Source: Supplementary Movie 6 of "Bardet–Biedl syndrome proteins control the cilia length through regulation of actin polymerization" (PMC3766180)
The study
The authors culture primary kidney medullary cells from normal (wild-type) mice and from mice lacking a BBS gene such as Bbs4. BBS genes are mutated in a human disorder of cilia. The authors compare the behaviour and the cytoskeleton of the cells.

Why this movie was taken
It appears to belong to a set following actin in living wild-type and Bbs4-null cells. The file has no descriptive caption and the frames carry no label, so its place in the set is inferred from the text and file order, and it is not known which genotype is shown. Non-confluent cells on glass were made to express actin-GFP (shown in grey; brighter means more labelled actin) and imaged 48 h later by confocal microscopy with a 40x water objective. The methods give one image every 30 s for 1 h. Single panel; no clock or scale bar visible.

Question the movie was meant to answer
How is actin arranged in these living cells, and does the arrangement change over the hour, and if so where?

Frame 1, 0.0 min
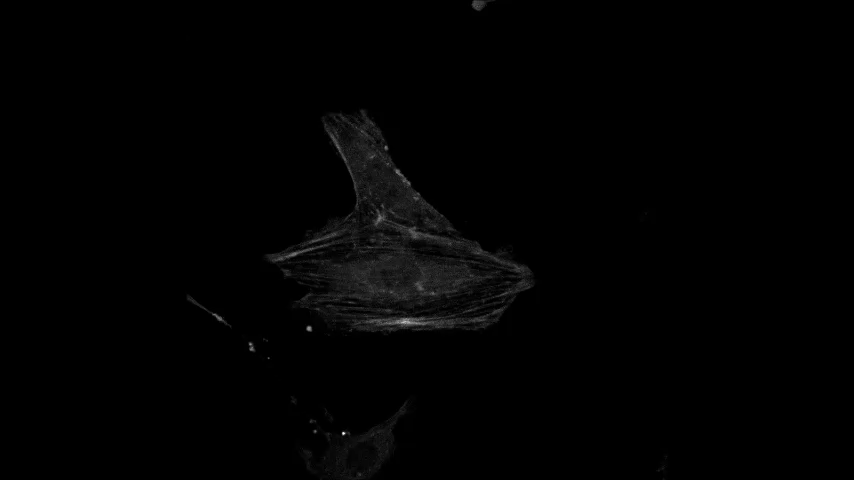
These kidney medullary epithelial cells are spread on glass with few neighbours, so their actin is organised mainly by adhesion to the substrate. Actin-GFP reports both filaments and unpolymerised monomer: bundles stand out, while the diffuse haze is probably mostly monomer and fine mesh. In adherent cells generally, actin and myosin II form contractile stress fibres anchored at focal adhesions, whereas Arp2/3-driven branched networks push out lamellipodia and ruffles. RhoA and Rac balance the two. The experiment asks whether losing a BBS protein, best known for ciliary trafficking, alters this balance; the genotype here is unknown.

At the start, the main cell looks strongly tensed along one axis. Long parallel stress fibres run past a dim oval, probably the nucleus, and converge on its pointed ends, where large adhesions would be expected, though none are labelled. The densest bundle reinforces the free margin opposite a broad arm. That arm has few fibres, a smooth concave edge backed by an actin cable, as expected of an edge under tension, and small actin-rich clumps along its other side. Bright actin foci and a cable mark its base, so it may be a second, overlapping cell joined there. Thin, faint fringes outside the fibres could be protrusive lamella. One frame cannot show turnover.

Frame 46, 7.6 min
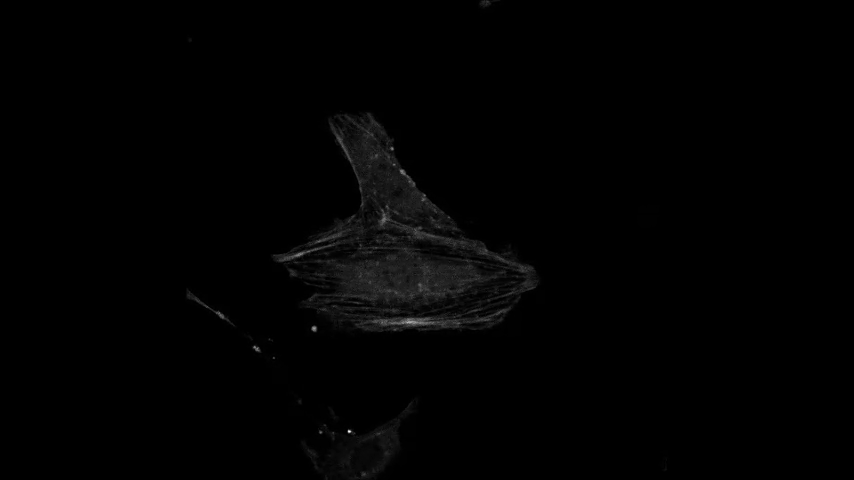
The main cell holds its contractile framework almost steady over these eight minutes. The same stress fibres span it, still converging on the same pointed ends, and the reinforced free margin keeps its dense bundle. The whole field, debris included, shifts together, so this is stage drift rather than migration. Tension against stable adhesions would explain the persistence. In other cells, actin in such fibres is replaced with a time constant of about 5 min [PMC9639824], so a constant pattern does not mean static molecules.

Beside the nucleus, an actin patch shrinks to small puncta by about 2.5 min. It could be a short-lived actin assembly coming apart, but the nuclear outline also fades and thin strands near the neighbouring cell become clearer, so a focus shift toward the glass may contribute.

At the arm's base the main focus persists, but a second focus farther along the cable loses about a fifth of its actin signal relative to the cell, so this junction-like actin is being remodelled. A faint dark oval within the arm, possibly a nucleus, modestly favours a second cell joined there. In the thin process beside the main cell, a bright actin focus starts sliding away from the main cell while nearby debris stays put. The outer fringes flicker without clear net advance.

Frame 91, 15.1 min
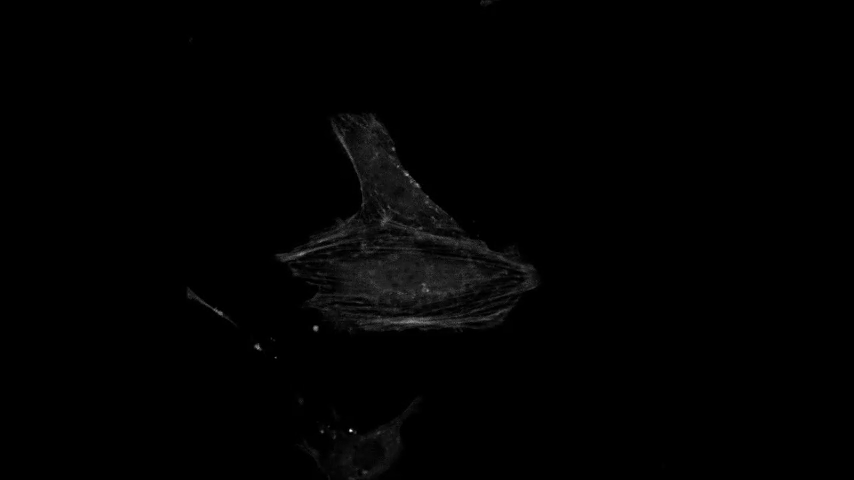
The main cell still carries its tension on the same stress fibres, but its ends have begun to creep inward. After allowing for stage drift, the tips beside the bay have moved steadily toward the nucleus since the start, and the opposite tip has just begun to follow, so the cell is about 1–2% shorter. This is slow contraction or adhesion slippage rather than abrupt detachment, since each tip keeps its fibres.

Beside the nucleus, the actin puncta brighten from about 12.6 min and form a small cluster by 15.1 min. Local polymerisation, perhaps on vesicles or in a small dorsal ruffle, could do this. However, the nuclear outline has sharpened again and the thin strands toward the neighbouring cell have faded, so focus has probably moved back up, and the earlier loss of the patch is weaker evidence for disassembly. Across the nucleus, below the arm's base, a faint punctum gains actin and begins to branch while fibres just beside it do not brighten.

Where the arm joins, the main focus persists with fine fibres radiating from it, consistent with a junction or anchorage under load, while the second focus along the cable keeps fading. Clumps along the arm's outer edge rearrange without that edge advancing, while a small fringe near the main cell's opposite tip becomes more distinct, possibly a local ruffle.

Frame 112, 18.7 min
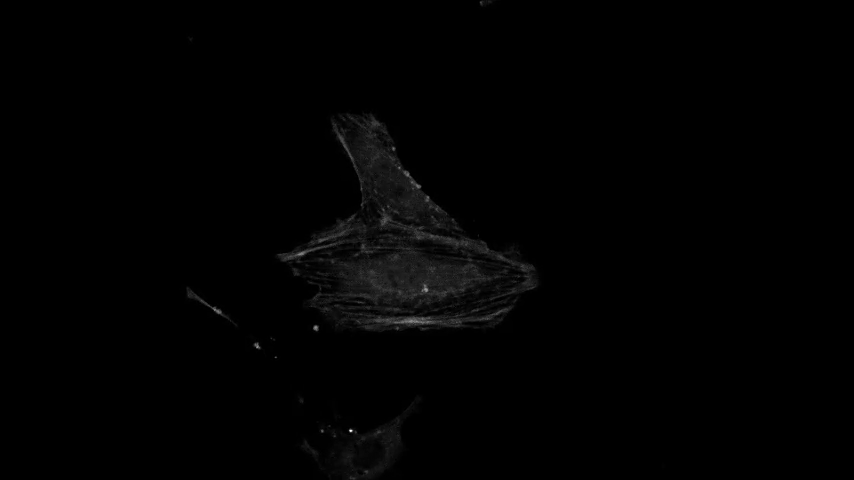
The main cell keeps its contractile scaffold, with the same fibres, dense free-margin bundle and pointed ends, so turnover within the fibres is presumably balanced. The concave bay between two of its anchoring tips is now more clearly lined by a thin actin arc, as expected of a membrane edge held taut between adhesions, but the tips themselves barely move.

The main change is still the actin cluster beside the nucleus. Its separate puncta draw together into one compact, brighter body by about 16.3–16.8 min, and it then stays put. It brightens while the nuclear detail becomes fainter, the opposite of the earlier pairing, so a focus shift explains it less easily. Local assembly or gathering of actin, perhaps on clustered vesicles, is more likely, though unproven without a membrane marker.

Along the arm's outer edge, some clumps dim while another builds up farther toward the base from about 16.8 min. This suggests local actin turnover in small ruffles or blebs, without the edge advancing.

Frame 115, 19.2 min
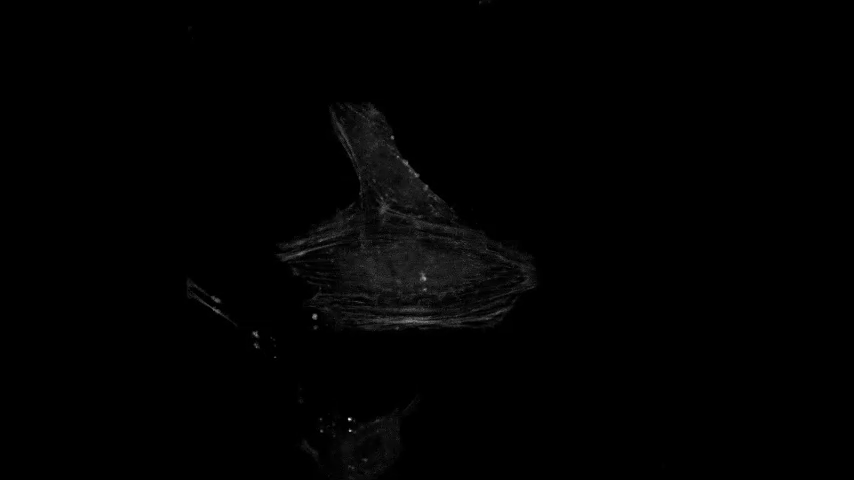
The cells show no clear actin remodelling in this half minute. The whole field, including loose debris, jumps together by the same amount, so this is a stage shift rather than contraction or migration, and the frame still carries a faint copy of the previous position. That double image explains the second spot beneath the actin cluster beside the nucleus, since the debris is duplicated with the same offset; the cluster has not split or shed a punctum. The apparent extra bundle along the free margin and the doubled cable on the arm's concave edge are likewise not new stress fibres.

Allowing for this, the cluster keeps its compact shape, the focus at the arm's base keeps its radiating fibres, and the clumps on the arm's outer edge hold their spacing. These assemblies therefore persist for at least 30 s, so they turn over slowly or are continually replenished. Fibre density and the taut bay edge cannot be judged reliably here.

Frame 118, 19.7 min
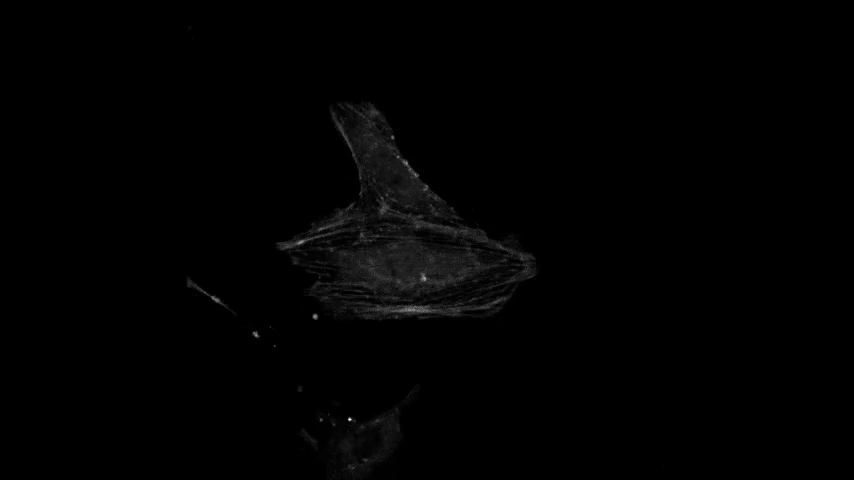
The cells show no resolvable actin remodelling over this half minute. With the double image gone, the contractile framework can be read again. The main cell has one dense bundle along its free margin, its stress fibres still converge on the same pointed ends, and the arm's concave edge has a single cable, so the apparent extra bundles were indeed residue of the stage shift. The margin seems to move toward the nucleus and the actin cluster, but the fibres at both ends and the main cell's opposite side are displaced equally. This is the image settling into its new position, not the cell contracting.

The cluster beside the nucleus is again one compact body with a dimmer lobe, which supports the view that it never split. The arm-base focus keeps its radiating fibres, and the outer-edge clumps keep their spacing. Contractile load and anchorage therefore appear balanced, although actin exchange within these structures would be invisible here.

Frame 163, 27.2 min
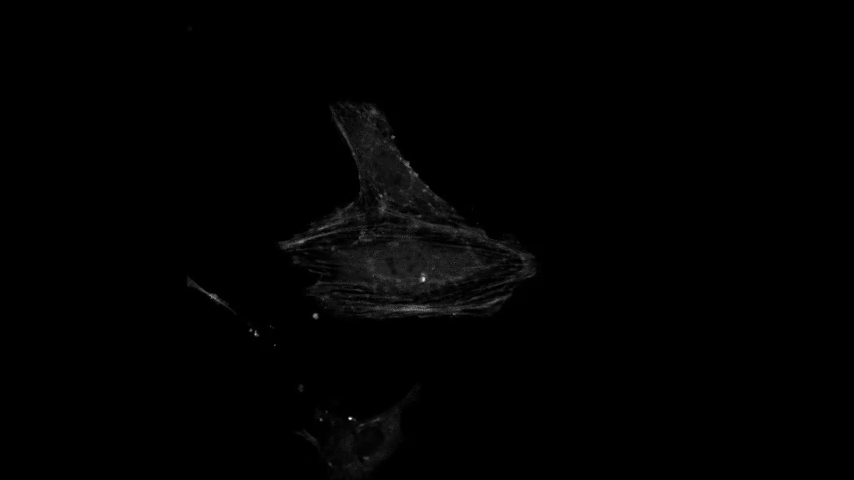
The main cell keeps building actin at the compact body beside its nucleus while its long axis slowly shortens. The body starts as a bright lobe with a dimmer one above it. The main lobe becomes brighter and rounder, clearly so by about 23.5 min, and its signal relative to the cell rises by roughly half while it hardly moves, with a small spot still attached at 27.2 min. Nearby fibres and loose debris do not brighten in parallel, so a general focus or intensity change is an unlikely cause. Filaments probably assemble or are gathered there faster than they are lost, perhaps around a vesicle cluster, but aggregation of the actin-GFP itself would look similar.

A second assembly grows across the nucleus, below the arm's base, where the small punctum has become a branched actin node, with no matching rise just beside it. The stress fibres and free-margin bundle persist, but both ends have now drawn inward, leaving the cell about 2–3% shorter than at the start, so contraction slightly outpaces anchorage.

The main focus at the arm's base persists but is weaker than at the start, and the outer-edge clumps vary in brightness without advance. In the separate lower cell, a short bundle stands out more along the concave edge, but its nuclear outline also sharpens, so focus may contribute.

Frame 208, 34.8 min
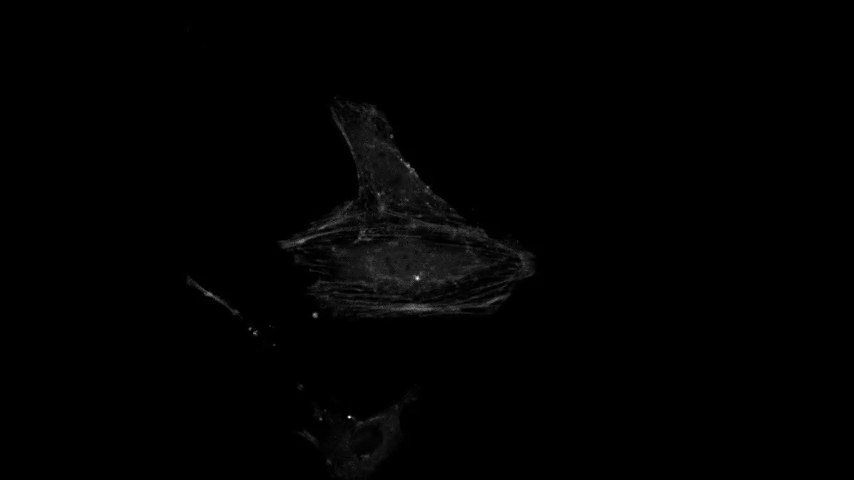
The main cell now moves its actin body as well as compacting it. Most of the dimmer spot is drawn in or left behind: from about 30 min a faint remnant separates and trails on the far side of the body from the bay. Over the whole interval the tight main focus creeps along the nuclear border, parallel to the stress fibres and toward the bay between the anchoring tips, by about 2% of the cell's length. Debris and the free-margin bundle barely shift, so this is not stage drift. The slow, steady path suggests an assembly carried by actin flow, or perhaps a vesicle cluster being transported; actin-GFP alone cannot separate these, and an aggregate could be carried the same way.

On the nucleus's other side, the branched actin node gains actin and spreads. Fibres beside it hardly change, so local assembly or gathering is likelier than focus.

The stress fibres persist, but both pointed ends keep creeping inward, leaving the cell about 3–4% shorter, and the small fringe near the opposite tip has shrunk, so protrusion there has given way to withdrawal. In the lower cell the concave-edge bundle looks more continuous while its protruding tip fades, perhaps partly through focus. The arm's outer-edge clumps redistribute without advance, though a faint spike at its far tip may be a small protrusion.

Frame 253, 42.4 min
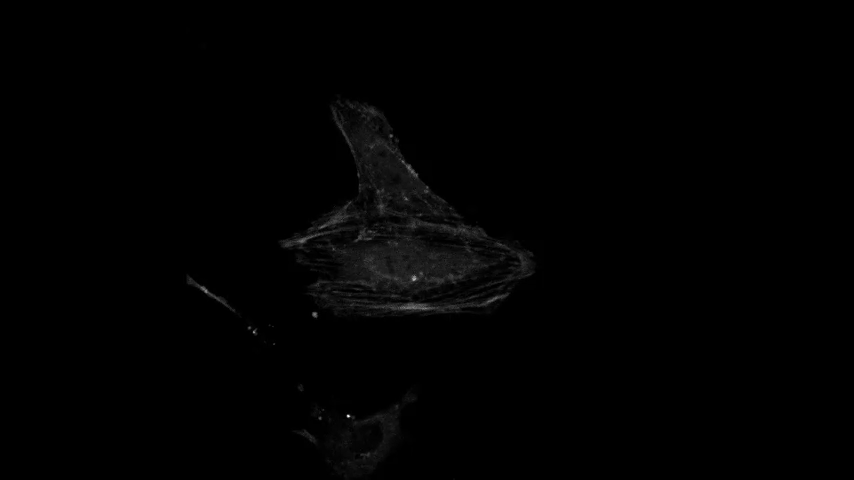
The main cell keeps drawing in its ends while the actin body beside its nucleus dims slightly. The stress fibres and free-margin bundle persist, but the bay's middle tip has moved clearly toward the nucleus and the opposite tip has followed a little, so the long axis is now roughly 4% shorter than at the start. Contraction therefore slightly exceeds what the end adhesions hold, or those adhesions slide.

The body keeps creeping along the nuclear border toward the bay, more slowly than before. It broadens and turns irregular from about 38.7 min, then dims modestly by 42.4 min, with its faint companion spot still trailing on the side away from the bay. Partial disassembly or dispersal of clustered vesicles would fit. However, the nuclear border and dark patches inside, probably nucleoli, are clearer from 38.7 min, and the free-margin bundle does not dim in parallel, so a focus change may contribute. Across the nucleus, the branched node holds its gained actin.

In the arm, separate clumps along the outer edge give way to a more continuous actin line around 39 min, without advance, suggesting cortical actin redistributing locally. A faint arc bounding the arm's oval further supports a nucleus, and so a second cell. The lower cell's tip is distinct again, so its earlier fading was probably focus rather than retraction.

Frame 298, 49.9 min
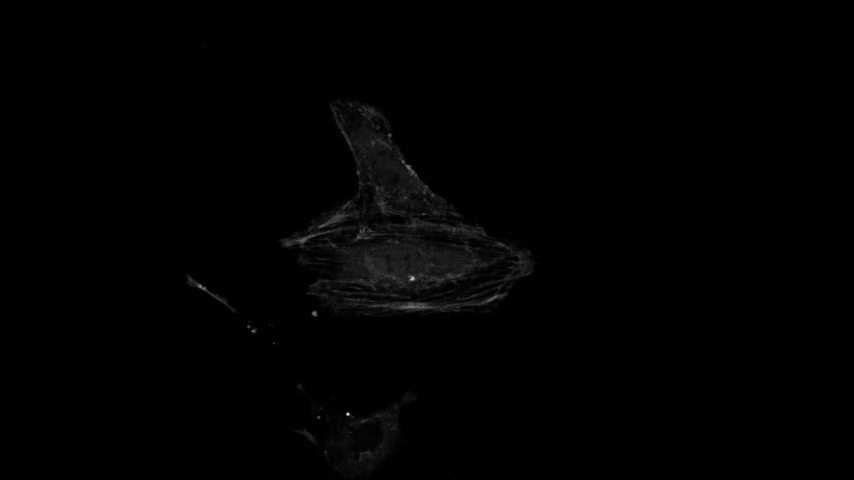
The main cell maintains the actin body beside its nucleus and enlarges its second actin assembly. After the dimming at 42.4 min, the body is compact and somewhat brighter again by about 47 to 48 min, while its faint companion spot fades. The earlier loosening was therefore temporary or partly a focus effect, and not the start of progressive disassembly. By 49.9 min the body looks notched, almost crescent-shaped. Actin partly coating a vesicle could give this shape, but one frame cannot establish it. Its creep toward the bay is now very slight.

Across the nucleus, the branched node brightens further and resolves into several lobes around dark gaps. It lies in line with strands running from the arm's base, so it could be actin where the two cells overlap, actin around vesicles, or a podosome-like group.

The stress fibres and free-margin bundle persist, but the ends are still creeping inward, with the cell now about 4–5% shorter than at the start. At the tip opposite the bay, a smooth curved actin band gives way to more separate, splayed fibres as the tip slowly retracts, so its anchorage may be reorganising.

In the arm, outer-edge clumps keep redistributing without advance, and a rounded dark area near its far end becomes better outlined, possibly a vacuole or a fold bordered by cortical actin.

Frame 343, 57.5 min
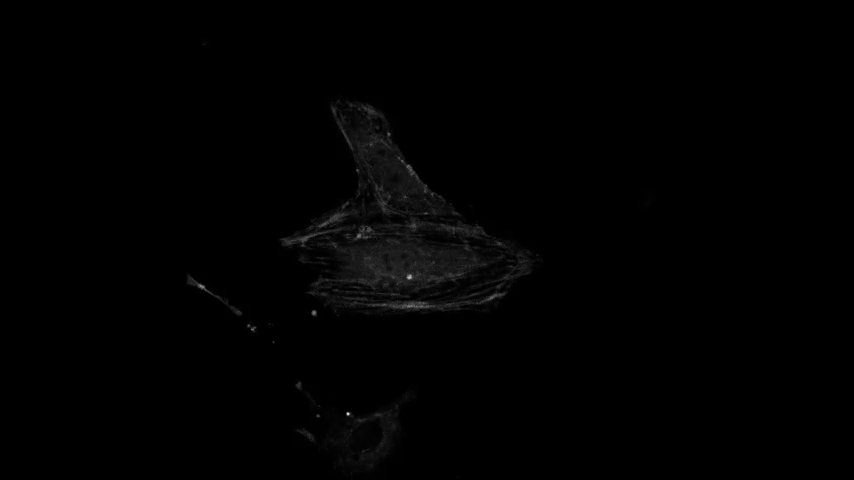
The main cell nears the end of the hour with the same stress-fibre pattern on a slightly shorter axis. Its ends lie about 4–5% closer together than at the start, and the inward creep has slowed. The body beside its nucleus loses its notch and becomes a compact, round focus by about 53.8 min. It then persists, still creeping very slightly toward the bay. The crescent was therefore transient, which weakens my suggestion of a partial actin coat on a vesicle; an aggregate remains possible.

At the tip opposite the bay, faint patches of actin appear just beyond the previous edge from about 53.8 min and remain at 57.5 min, when the tip looks more diffuse. This is probably a small lamellar protrusion or ruffle, with the stress fibres behind it still anchored, so the tip now extends locally after its slow retraction.

At the arm's base, straight strands running into the arm grow clearer, though the nuclear outline fades as stress fibres sharpen, so focus nearer the glass probably contributes. The lobed node across the nucleus, already brighter than its surroundings for much of the hour, gains a still brighter lobe by about 57 min. This continues its slow build-up, which the steady fibres beside it argue is not only focus.

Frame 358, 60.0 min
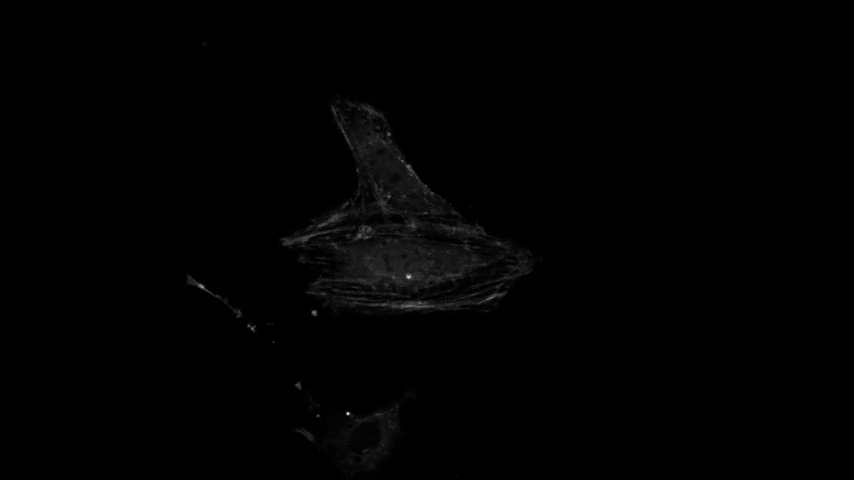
The cells end the recording with the same contractile arrangement: stress fibres, dense free-margin bundle and pointed ends are all still recognisable, and nothing detaches in these last minutes.

Local actin remains dynamic. In the node across the nucleus, the brightest lobe dims by about a fifth after 57 min, and a separate spot on its bay side flares at about 58–59 min and fades by 60 min. The lobed, lattice-like cluster with dark gaps that formed earlier remains, so a lasting assembly carries short-lived actin bursts. Actin around clustered vesicles, a small dorsal ruffle or a contact with the overlapping arm would fit, though nothing marks membrane. At the arm's base, the sharp strands soften from about 59.2 min as the nuclear outline returns, so focus probably moved up and this need not be fibre loss.

The body beside the nucleus stays compact, with no clear further travel. The faint actin beyond the opposite tip also persists without clear advance. Over the hour, then, the load-bearing fibres kept their arrangement but the cell drew in both ends by about 5% of its length in total. Meanwhile two actin assemblies grew on either side of the nucleus, as the second focus at the arm's base and the fringe near the opposite tip faded.

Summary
These kidney medullary cells keep the same contractile actin pattern for an hour, but the main cell slowly draws in its ends while smaller actin structures turn over around that framework. Its stress fibres, dense free-margin bundle and pointed ends stay recognisable from 0 to 60 min. After drift is removed, both ends creep steadily inward, shortening the long axis by about 5%. Its adhesions were not labelled. Whole-field shifts, including the 19.2 min jump, were stage movement.

Beside the nucleus, an initial actin patch shrank. Puncta brightened there from 12.6 min, gathered into one body by 16.3–16.8 min, and intensified until about 27 min. The body then crept along the nuclear border, dimmed slightly near 42 min, and ended as one compact focus. Across the nucleus, a faint punctum grew from about 12 min into a branched node, and by 45–50 min into a lobed cluster with dark gaps; its bright signal more than doubled relative to the cell. Meanwhile a second focus on the cable at the arm's base faded to nearly half by about 35 min, and the fringe near the opposite tip shrank after about 20 min. Arm-edge clumps redistributed without advance, and faint actin appeared beyond the opposite tip from about 53.8 min. Actin was therefore probably assembled, lost or moved locally, within a cell that contracted slightly.

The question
The movie answers this partly. Actin is arranged mainly as long, parallel stress fibres converging on pointed ends, with a dense free-margin bundle, as the 0.0 and 60.0 min frames show. That arrangement persists. Change occurs at the ends, which draw inward (compare 0.0, 27.2 and 60.0 min), and in local assemblies: the perinuclear body forms, brightens (18.7 and 27.2 min) and moves toward the bay (42.4 and 60.0 min), and the node across the nucleus grows (15.1, 34.8 and 49.9 min). Steady movement of the tips and the body relative to fixed debris is the clearest evidence. Molecular turnover within fibres cannot be seen. With genotype unknown and no comparison cell, the movie cannot show what losing a BBS protein does.

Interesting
1. The perinuclear actin body gathers, brightens and creeps along the nuclear border. It could be actin around clustered vesicles, an assembly carried by flow, or an actin-GFP aggregate. I am confident it moves, but not what it is. Photobleaching recovery, Lifeact in place of actin-GFP, and endosome or centrosome markers would help separate these.

2. The node across the nucleus builds up over most of the hour into a lobed cluster with dark gaps, while fibres beside it hardly change. It might be actin around vesicles, a dorsal ruffle, a podosome-like group or a contact with the overlapping arm. I am confident that actin accumulates there, but not why. Z-stacks with membrane, cortactin and vinculin markers, plus Arp2/3 inhibition, would test this.

3. The main cell shortens without visibly losing stress fibres. Contraction could outpace adhesion, or adhesions could slide inward; light-induced stress from imaging is also possible. I am confident of the shortening, not of its cause. Paxillin imaging, traction-force measurement, lower light dose and myosin II inhibition would separate these.

4. In the thin process beside the main cell, a bright actin focus travels away from the main cell for about 45 min, covering roughly a tenth of that cell's length, then nearly stops. It could be actin flow or transport toward a cell outside the field, or remodelling of a retraction fibre. I am confident of the movement, but not of its cause. A wider field, a membrane marker and myosin II inhibition would test it.

